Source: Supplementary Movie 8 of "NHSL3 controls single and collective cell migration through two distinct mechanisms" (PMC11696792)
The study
The authors deplete, knock out or re-express NHSL3 in untransformed human breast epithelial cells, film them as single cells or as monolayers closing a wound, and test what NHSL3 does in cell migration.

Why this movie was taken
It compares NHSL3 with its relative NHSL1 in single-cell migration. Dissociated MCF10A cells on fibronectin-coated dishes were transfected with siRNA pools; cells were analysed 3 days after siRNA transfection. Four labelled panels: siCTRL (control, top left), siNHSL1 (top right), siNHSL3 (bottom left), siNHSL1 + siNHSL3 (bottom right). Images are greyscale transmitted light without a fluorescent marker (exact contrast method not stated for this assay). Cells were tracked by hand; the blue lines appear to be these tracks. One frame every 10 min, 10x objective; the printed clock (h:min) runs from 00:00 to 07:40. Scale bar 40 µm.

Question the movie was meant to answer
How do single cells move, in path shape and direction, when NHSL1 and NHSL3 are depleted alone or together, compared with control cells?

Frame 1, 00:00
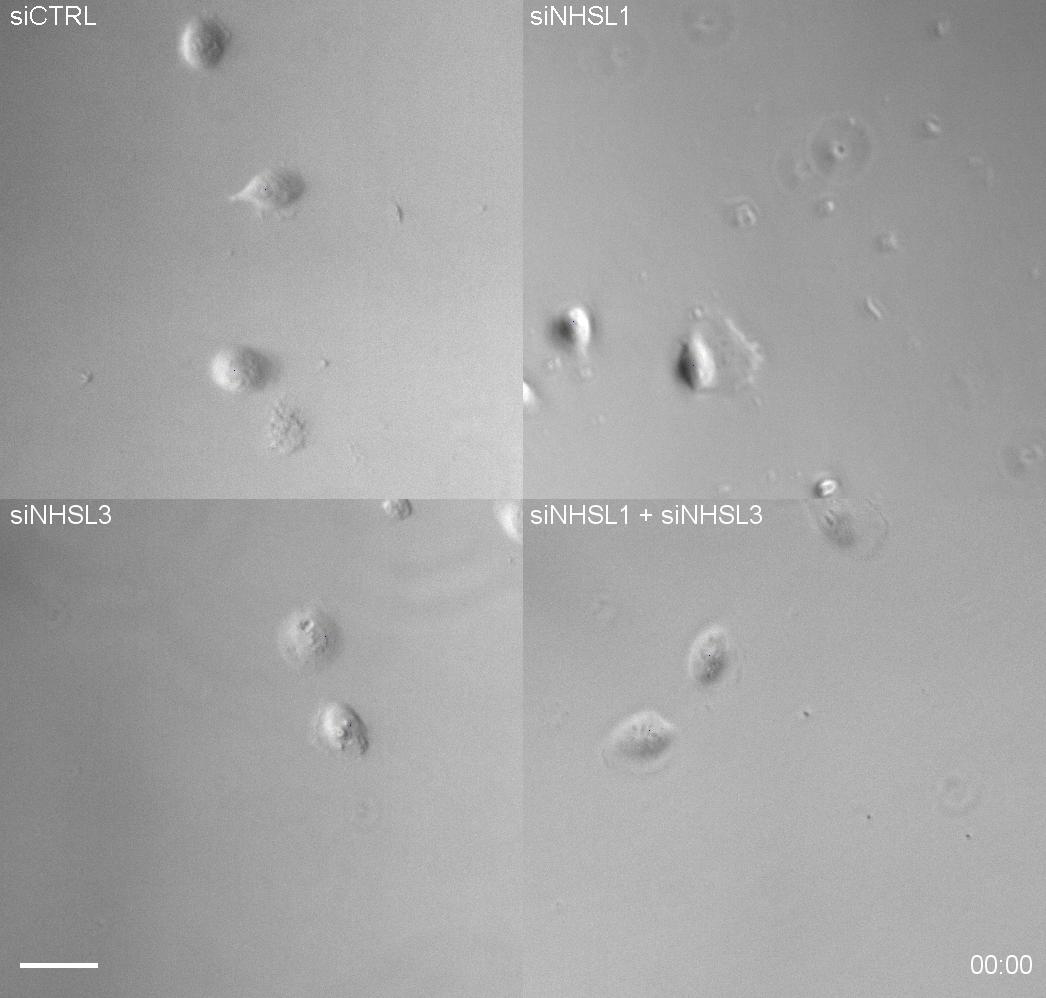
Each isolated MCF10A epithelial cell is a self-contained crawling machine. Integrins grip fibronectin, Rac1 activates the WAVE complex, and WAVE turns on Arp2/3, which builds the branched actin that pushes out a flat lamellipodium while myosin pulls in the rear. With no neighbours to orient it and no imposed gradient, a cell's path depends largely on how long one lamellipodium stays dominant. In other work, NHS-family proteins have been linked to the WAVE complex, and NHSL1 has been reported both to restrain and to support migration, depending on the study. Depleting NHSL1, NHSL3 or both therefore tests whether the two relatives steer cells alike, oppositely or redundantly.

The cells have attached, but to differing degrees. One control cell is teardrop-shaped with a tapering process, while others are compact and domed; a shrunken, rough-surfaced body nearby is probably a dying cell. An NHSL1-depleted cell is clearly polarised, its thick body behind a broad, thin lamella with a ruffled edge, so losing NHSL1 has not abolished protrusion. The NHSL3-depleted cells look rounded, and the doubly depleted cells carry thin, flat margins. With only starting points marked and few cells per condition, these shapes cannot yet reveal speed or persistence.

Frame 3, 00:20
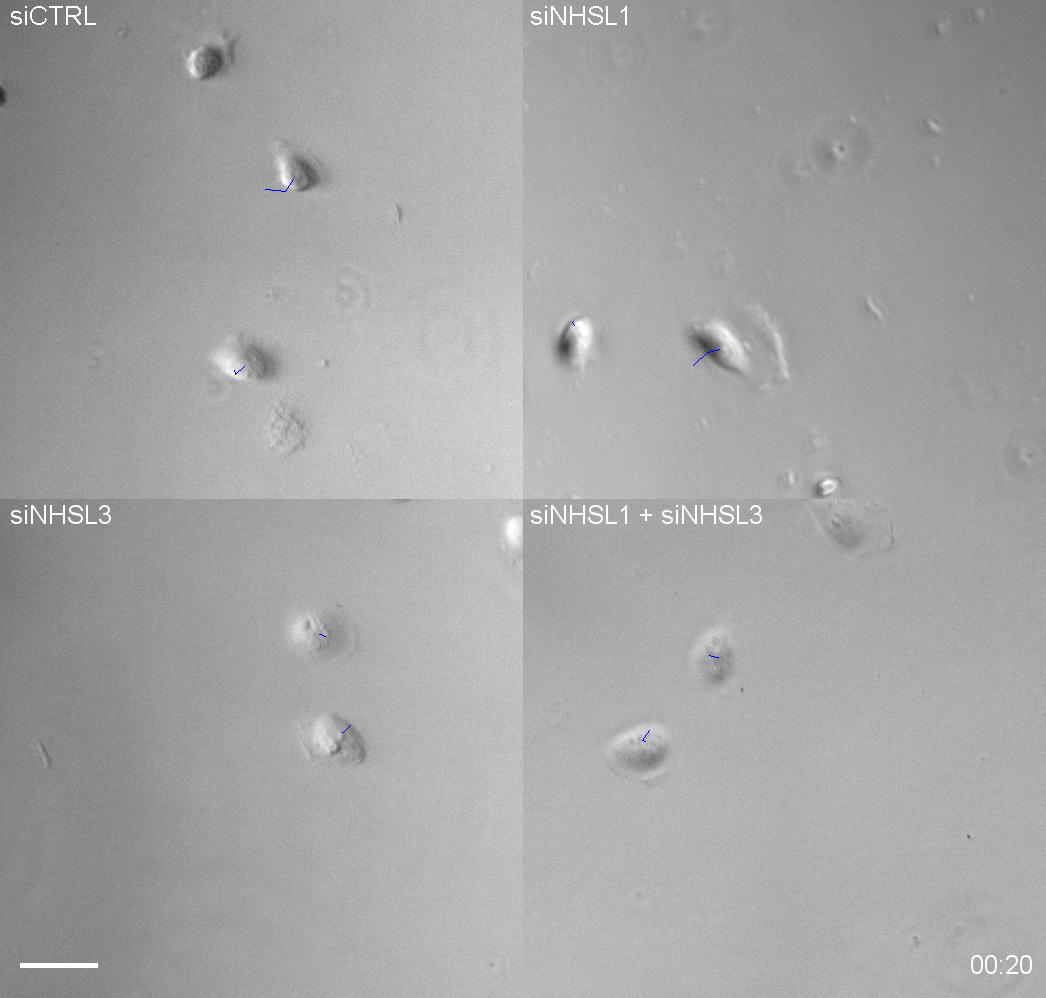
The polarised cells have turned protrusion into travel. The teardrop-shaped control cell moved away from its tapering process, which was gone within 10 min, so that process was a trailing tail: probably myosin contraction and adhesion release freed the rear. The cell then broadened across its direction of travel and turned sharply, covering roughly 18 µm in all.

The polarised NHSL1-depleted cell carried its body toward its broad lamella by about 16 µm while the front advanced a similar distance and gathered into a continuous ridged ruffle. Front and rear therefore remain coupled in this cell, consistent with sustained Arp2/3-driven protrusion. Its compact neighbour hardly moved.

The NHSL3-depleted and doubly depleted cells shifted only about 4–8 µm, although one NHSL3-depleted cell now shows a thin margin on the side it moved toward. The lower control cell also barely moved, so variation within a condition still rivals any difference between conditions. The rough, shrunken control body is unchanged, supporting the idea that it is dead or dying.

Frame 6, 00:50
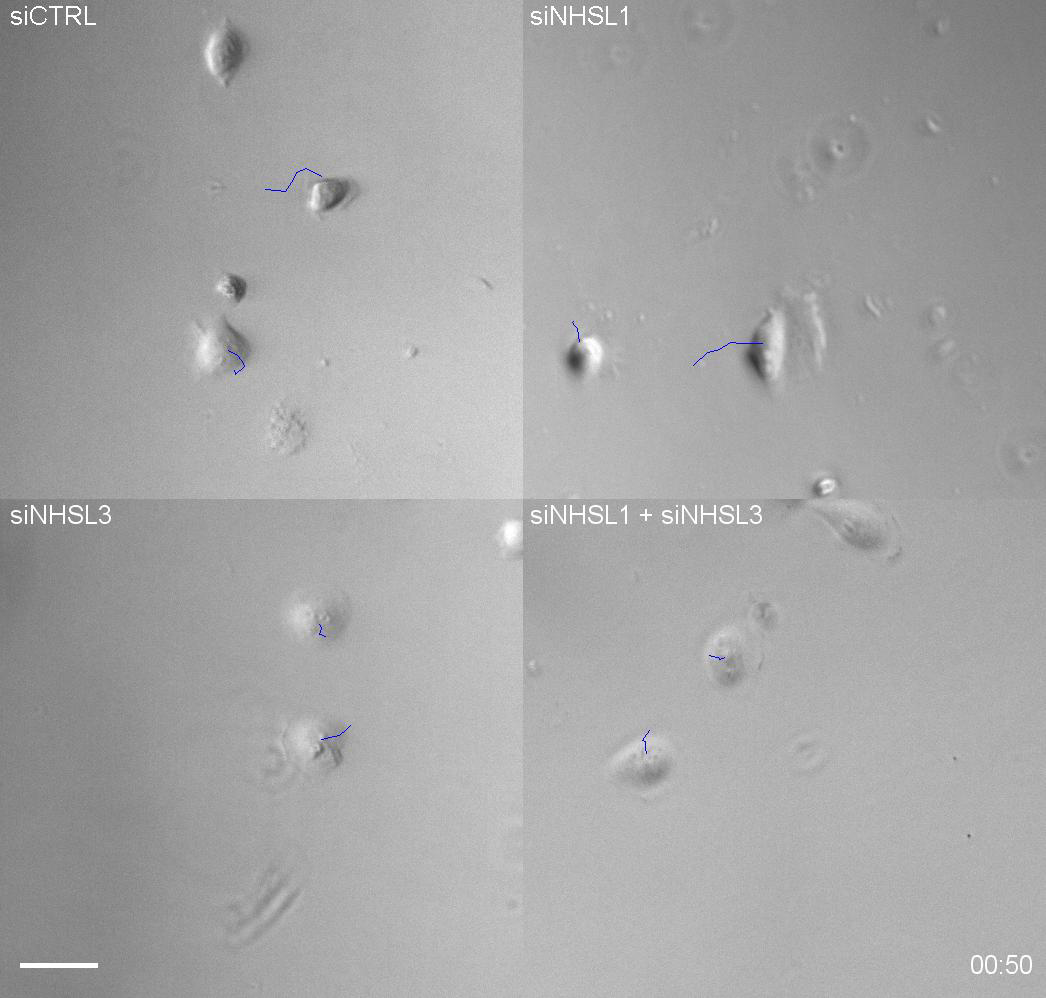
The polarised NHSL1-depleted cell now migrates like a steady fan. Its body swung broadside to the direction of travel and advanced about 22 µm in 30 min while the ruffled front kept its lead over the body. Broad protrusion and rear retraction therefore stayed matched, which probably keeps one lamellipodium dominant and straightens the path.

The upper control cell travelled about 14 µm but turned again, alternating between elongated and compact shapes, as expected if its front is repeatedly rebuilt. The lower control cell has begun to move, turning back and putting out uneven protrusions. The small round body now beside it crossed about 75 µm per 10 min, too fast for crawling, so it is probably floating.

One NHSL3-depleted cell held its heading for about 11 µm; the other stayed nearly in place. Tracked doubly depleted cells moved only 3–7 µm, yet an untracked neighbour developed a tapered rear behind its ruffled front, so double depletion does not prevent polarisation.

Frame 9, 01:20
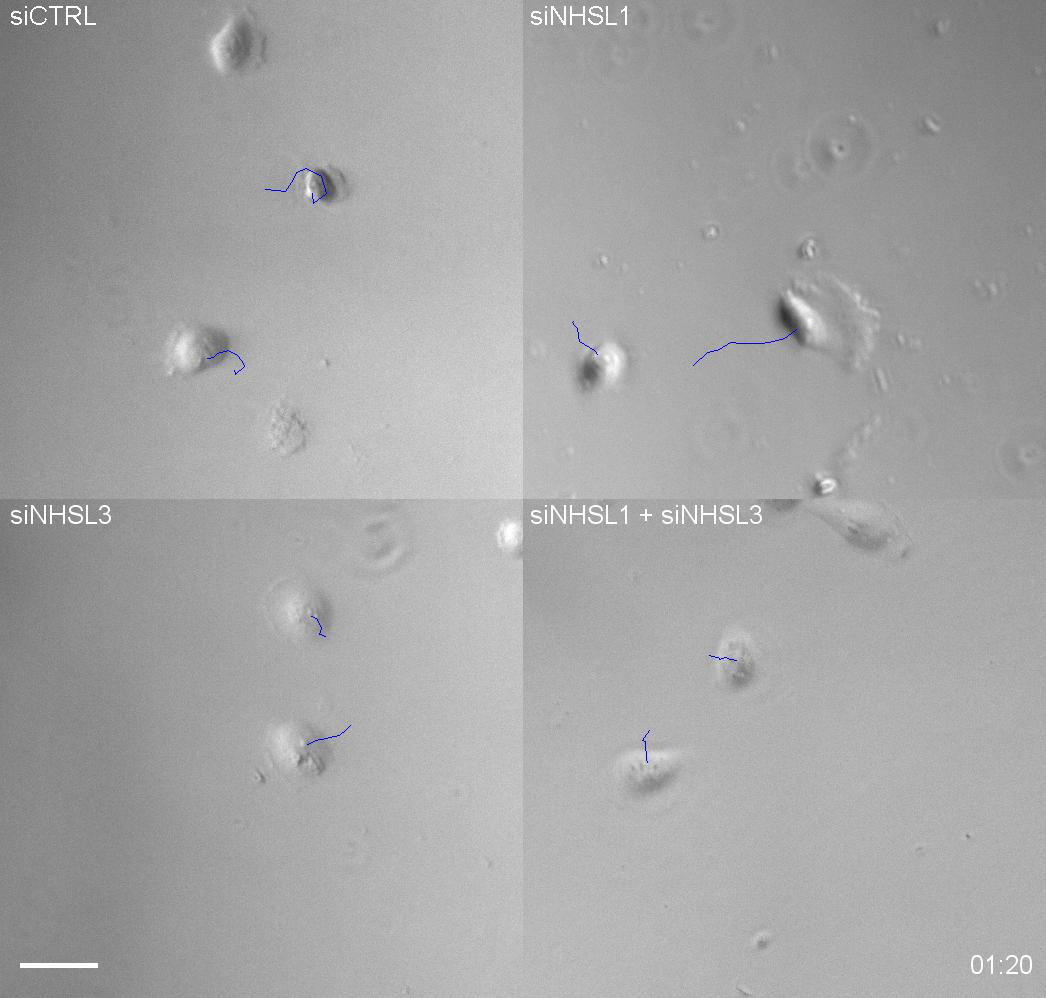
The polarised NHSL1-depleted cell is now extending its front faster than it moves its body. The ruffled edge advanced roughly 28 µm while the body covered about 19 µm and turned obliquely, leaving a wider fan-shaped lamella. Branched actin assembly probably outpaced rear retraction, and as the fan spread to one side the path curved gently instead of breaking. Its compact neighbour travelled about 11 µm, extending a protrusion toward its heading and withdrawing it within 10 min, probably because adhesions failed to stabilise it.

The upper control cell hooked back on itself, so its roughly 20 µm of travel gave only about 10 µm of displacement. The lower control cell held its new heading for about 12 µm, so controls do not all reorient at the same rate.

The NHSL3-depleted cells moved about 6–8 µm, one behind a widening thin margin, and the tracked doubly depleted cells about 5–7 µm. One of the latter raised a ruffle and lost it within 10 min, so its protrusive activity is not yet producing much travel.

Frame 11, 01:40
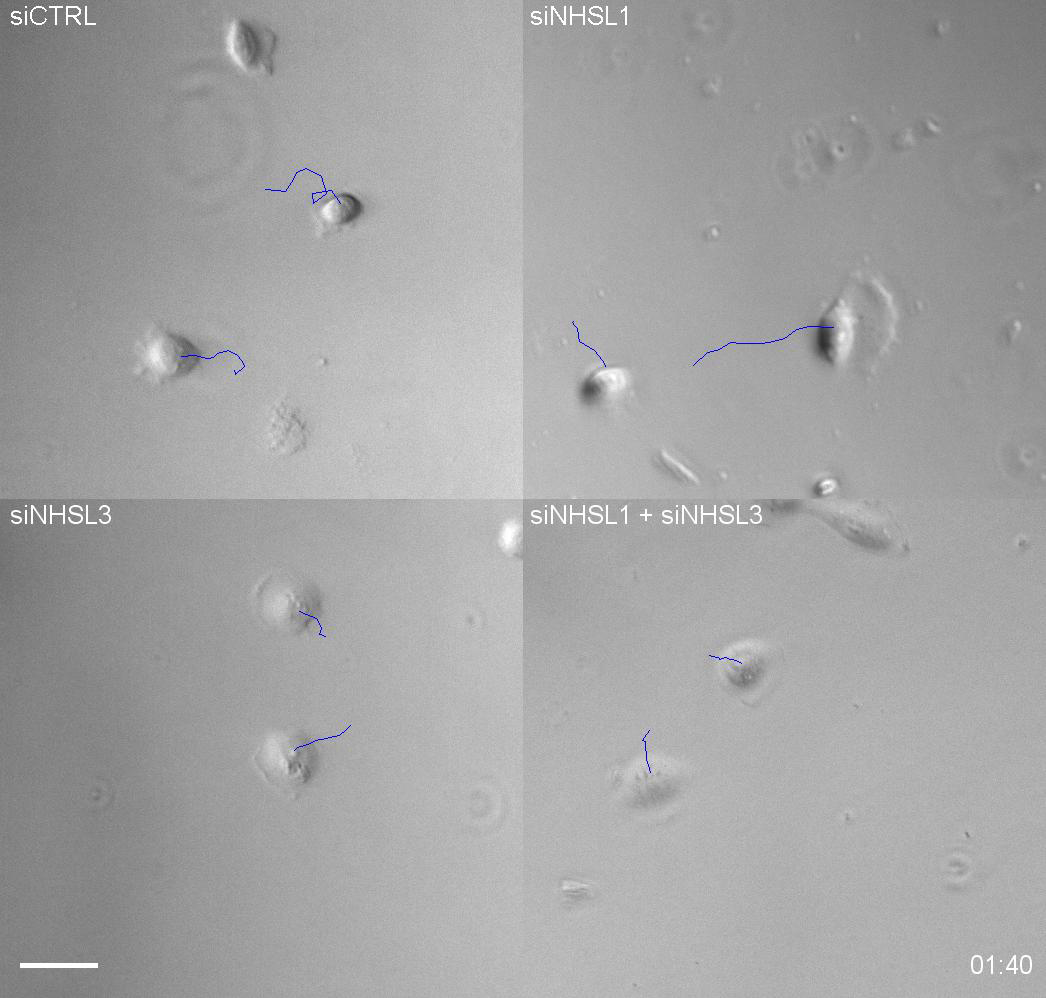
The polarised NHSL1-depleted cell is now pulling its body up behind a front that had run ahead. The body advanced about 19 µm and swung broadside again, while the ruffled edge gained only about 10 µm and drew into a smoother, narrower arc. Myosin contraction and rear release probably caught up with actin assembly, so the lopsided spread of the last interval was corrected without a change of front. Its compact neighbour crept about 8 µm.

The upper control cell crossed its own path. It led with a thin margin for 10 min, then turned, lost that margin and raised small ruffles elsewhere, which supports repeated rebuilding of the front. The lower control cell kept its heading for about 14 µm behind uneven ruffles.

Both NHSL3-depleted cells moved about 7 µm, each toward a crescent-shaped lamella, so slow travel can still be directed. The tracked doubly depleted cells moved 3–6 µm; one went from pointed to fan-shaped within 10 min with little displacement, again uncoupling shape change from travel.

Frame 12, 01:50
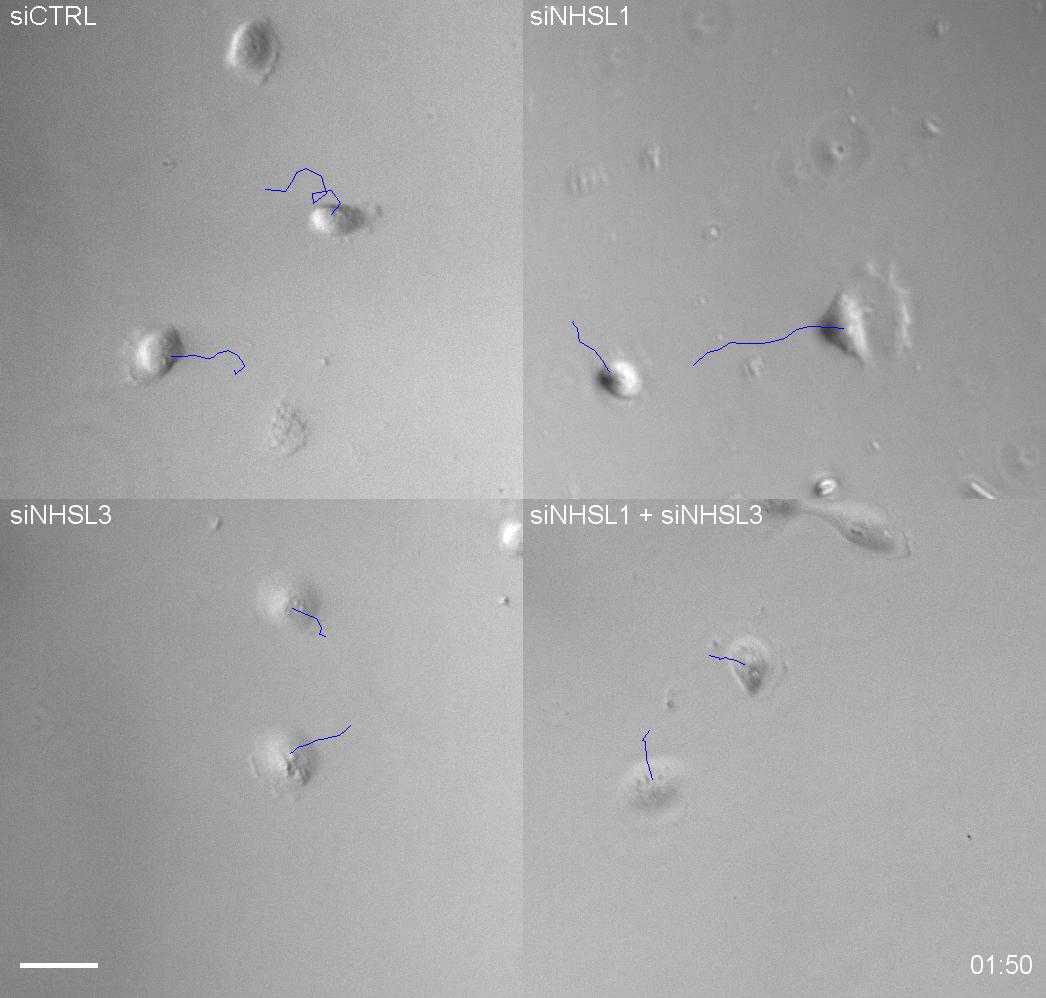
The polarised NHSL1-depleted cell has slowed because its rear is holding on while its front keeps advancing. The broadside body drew into a triangle with its point at the back, that rear point hardly moved, and the cell's tracked position advanced only about 5 µm while the front gained roughly 7 µm and its smooth arc broke into uneven ruffles. Rear adhesions are probably resisting myosin contraction, so the catch-up of the last interval was brief, yet the heading did not change. Its compact neighbour rounded up and crept about 3 µm.

The upper control cell bent its path by nearly a right angle while its body shifted only a few micrometres, and it elongated, leaving a rough-tipped extension on the far side; this may be a trailing tail or a competing protrusion. The lower control cell kept its heading for about 5 µm as its ruffles subsided.

The NHSL3-depleted cells moved 3–4 µm each. One doubly depleted cell withdrew its lower margin into a point, leaving a fan on the opposite side, but moved only about 2 µm: it has polarised without yet travelling.

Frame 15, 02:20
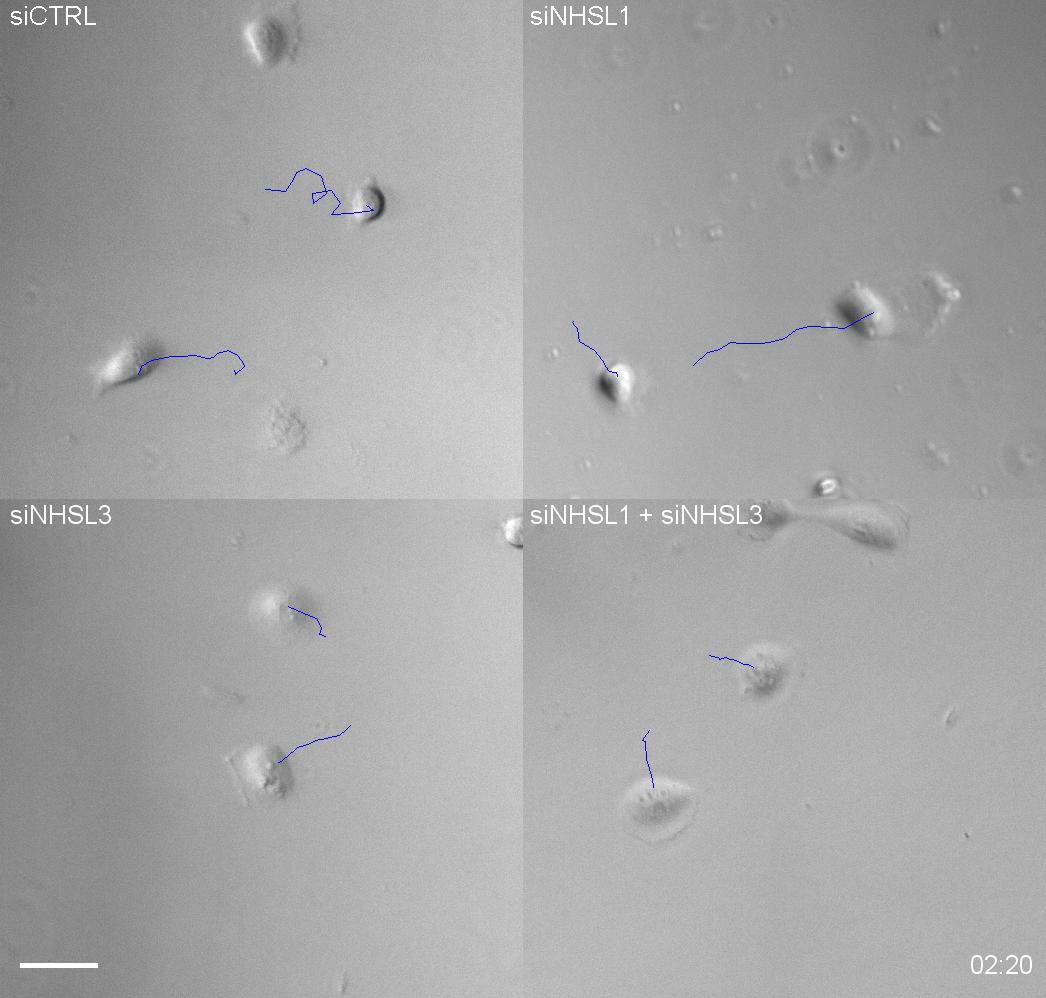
The polarised NHSL1-depleted cell has freed its rear and steered by reshaping its front. Its pointed back was drawn into a compact body that advanced about 17 µm, while ruffling became concentrated on one flank of a narrower lamella and the path bent toward that flank. Branched actin assembly probably shifted there, so the cell turned without building a new front. Its compact neighbour stretched back along its track and shortened again, gaining only about 5 µm.

The upper control cell moved about 20 µm toward its rough-tipped extension before becoming compact, so that extension was a competing protrusion that won, not a trailing tail. The lower control cell travelled about 18 µm behind a tapered leading process.

One NHSL3-depleted cell advanced about 8 µm behind a straight-edged lamella; the other moved about 2 µm. The tracked doubly depleted cells moved about 4 µm each. One lost its pointed rear within 10 min, so that polarity was transient. Their untracked neighbour now has ruffled margins at opposite ends, suggesting competing fronts, unless it is two joined cells.

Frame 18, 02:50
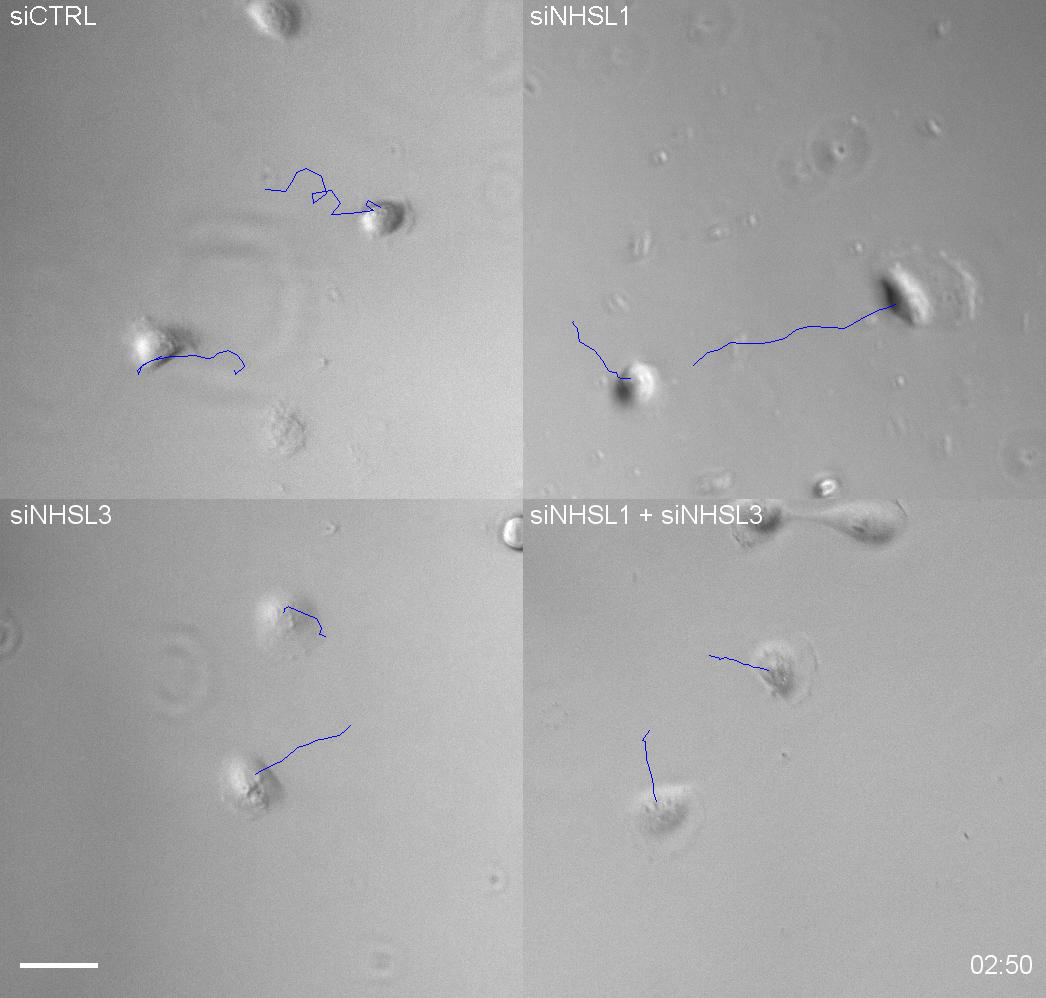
The polarised NHSL1-depleted cell has repeated its stretch-and-release cycle without losing its front. Its rear drew out to a point behind a spreading lamella, then snapped in, leaving the body broadside and roughly 20 µm further on behind a broad ruffled arc. Rear adhesion probably sets its step rhythm, while persistent Arp2/3-driven protrusion sets its heading. Its compact neighbour extended a tapered process, then rounded up about 8 µm further on.

The controls show polarity being reset. The lower one withdrew its leading process and its body backed up by about 15 µm, ending its straight run. The upper one zigzagged, with only about 10 µm net displacement.

One NHSL3-depleted cell held a straight course for about 13 µm even though its straight-edged lamella disappeared; the other hooked. The doubly depleted cells each advanced about 8 µm: one behind a widening fan, the other keeping its heading despite a side protrusion that soon retracted. In their untracked neighbour, the bridge between the thick ends thinned, making two joined cells more likely.

